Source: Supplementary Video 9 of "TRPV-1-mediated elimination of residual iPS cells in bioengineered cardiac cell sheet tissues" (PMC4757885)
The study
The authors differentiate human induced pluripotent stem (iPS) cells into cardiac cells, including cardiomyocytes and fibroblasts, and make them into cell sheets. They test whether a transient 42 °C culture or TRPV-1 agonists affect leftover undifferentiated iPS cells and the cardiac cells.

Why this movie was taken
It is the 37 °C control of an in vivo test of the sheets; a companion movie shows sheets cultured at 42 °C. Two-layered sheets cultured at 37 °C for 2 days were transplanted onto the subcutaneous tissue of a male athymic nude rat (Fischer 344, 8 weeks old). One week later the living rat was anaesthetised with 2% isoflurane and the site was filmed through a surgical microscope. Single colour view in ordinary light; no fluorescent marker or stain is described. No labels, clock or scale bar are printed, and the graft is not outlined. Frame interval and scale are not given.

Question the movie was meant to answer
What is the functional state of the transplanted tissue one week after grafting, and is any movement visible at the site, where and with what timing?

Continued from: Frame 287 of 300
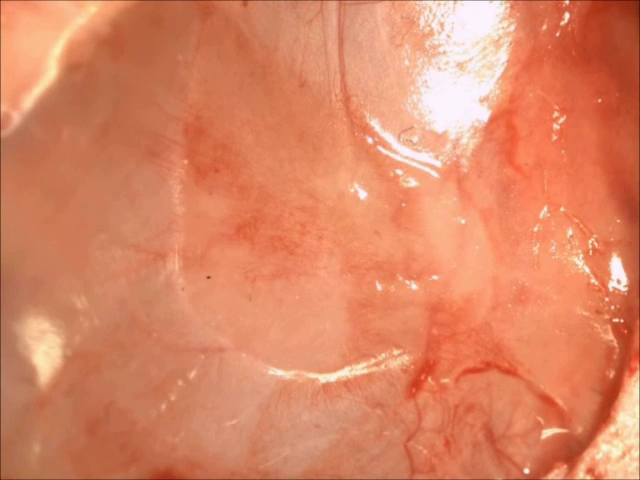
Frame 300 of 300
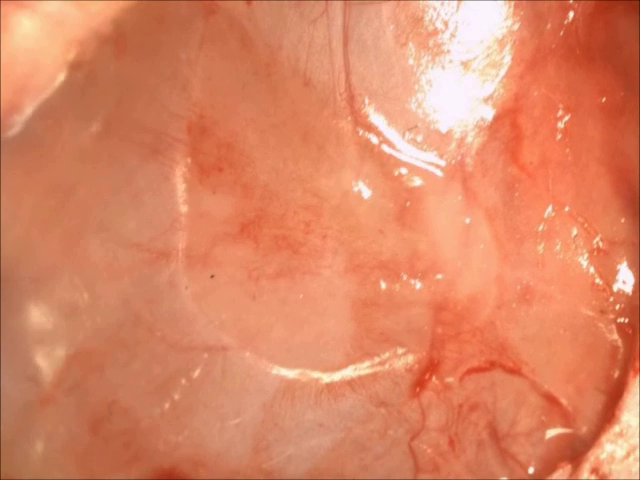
The graft candidate completes a contraction here and relaxes as the rat's next breath approaches. The pale area is smallest and its central reflections brightest at about 288 to 289, with the host bed still. It begins lengthening by 291 and the reflections are gone by about 293. From 292 to 299 the whole bed makes its slow slide, so much of the relaxation overlaps host movement. By 300 the bed has reversed into the breath and the reflections are returning, perhaps with the start of another contraction.

Over the movie about 21 contractions peak on average 14 frames apart, half the 28 to 29 frame breath. In all ten seen within a pause the pale area shrinks by about half a percent, and its surroundings are drawn toward the blood-rich network while the bed is nearly still. Their timing slipped later by about 3 frames and then returned. Living, spontaneously beating cardiomyocytes one week after grafting are the best explanation; lack of net drift leaves entrainment possible. Conduction, force and leftover iPS cells cannot be judged.

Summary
Human iPS cell-derived cardiomyocytes in the grafted sheet are expected to fire spontaneously, admit calcium and shorten together through gap junctions, while fibroblasts support them and rat vessels supply blood. Two rhythms appear at the site. The rat's breathing carries host tissue and graft candidate together: a slow slide over several frames, then a fast reversal peaking near frames 17, 45, 74, 102, 130, 159, 188, 216, 245 and 274, about 28 to 29 frames apart. The second rhythm is local. About every 14 frames the pale area shrinks slightly, its surroundings are drawn toward the blood-rich network, and small reflections over its centre brighten as the surface tilts. They vanish when the area lengthens again. Contractions peak near 3, 17, 32, 45, 60, 73, 88, 101, 117, 129, 148, 163, 177, 190, 205, 218, 232, 246, 260, 275 and 289. Those near a breath's peak are mixed with it. Cardiomyocyte beating is the best explanation.

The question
Largely answered. In all ten contractions seen within a respiratory pause (near 32, 60, 88, 117, 148, 177, 205, 233, 260 and 289), the pale area shrinks by about half a percent while the host bed is nearly still. Host tissue to its right and below moves toward it; tissue farther away shows no matching shortening. Renewed shortening 11 to 15 frames after a breath is hard to explain by recoil. This indicates living, beating tissue after one week, as the authors' legend for the movie says. The graft is not outlined, so its limits are inferred. Without a frame interval, no rate can be given. Leftover iPS cells, force and any heat effect cannot be judged.

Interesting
First, the beat stays near two per breath, but pause contractions began 11 to 12 frames after the breath's peak at first, 14 to 15 after one 19-frame interval (129 to 148), and 12 to 13 by the end. Breathing hardly varied. A variable graft pacemaker fits. Loose entrainment remains possible, since an oscillating mechanical probe can entrain cardiomyocytes (PMC5797104). Brief ventilator pauses with graft and host electrodes would separate them; other human iPS cell-derived grafts in nude rats beat independently of the host heart (PMC5371992).

Second, when contraction came after the breath's peak (near 159 and 188), the relaxed pale area was stretched longest just before it shortened. Active tissue may resist the breath's pull when the two coincide. This is a guess; strain mapping while pacing the graft at chosen phases of the breath would test it.

Third, the contraction converges on a fine, blood-rich network, and short, aligned vessels fringe the lower margin. Host vessels may have grown into beating tissue, or may simply overlie it. Perfused lectin with human troponin and human- and rat-specific endothelial staining would test this.

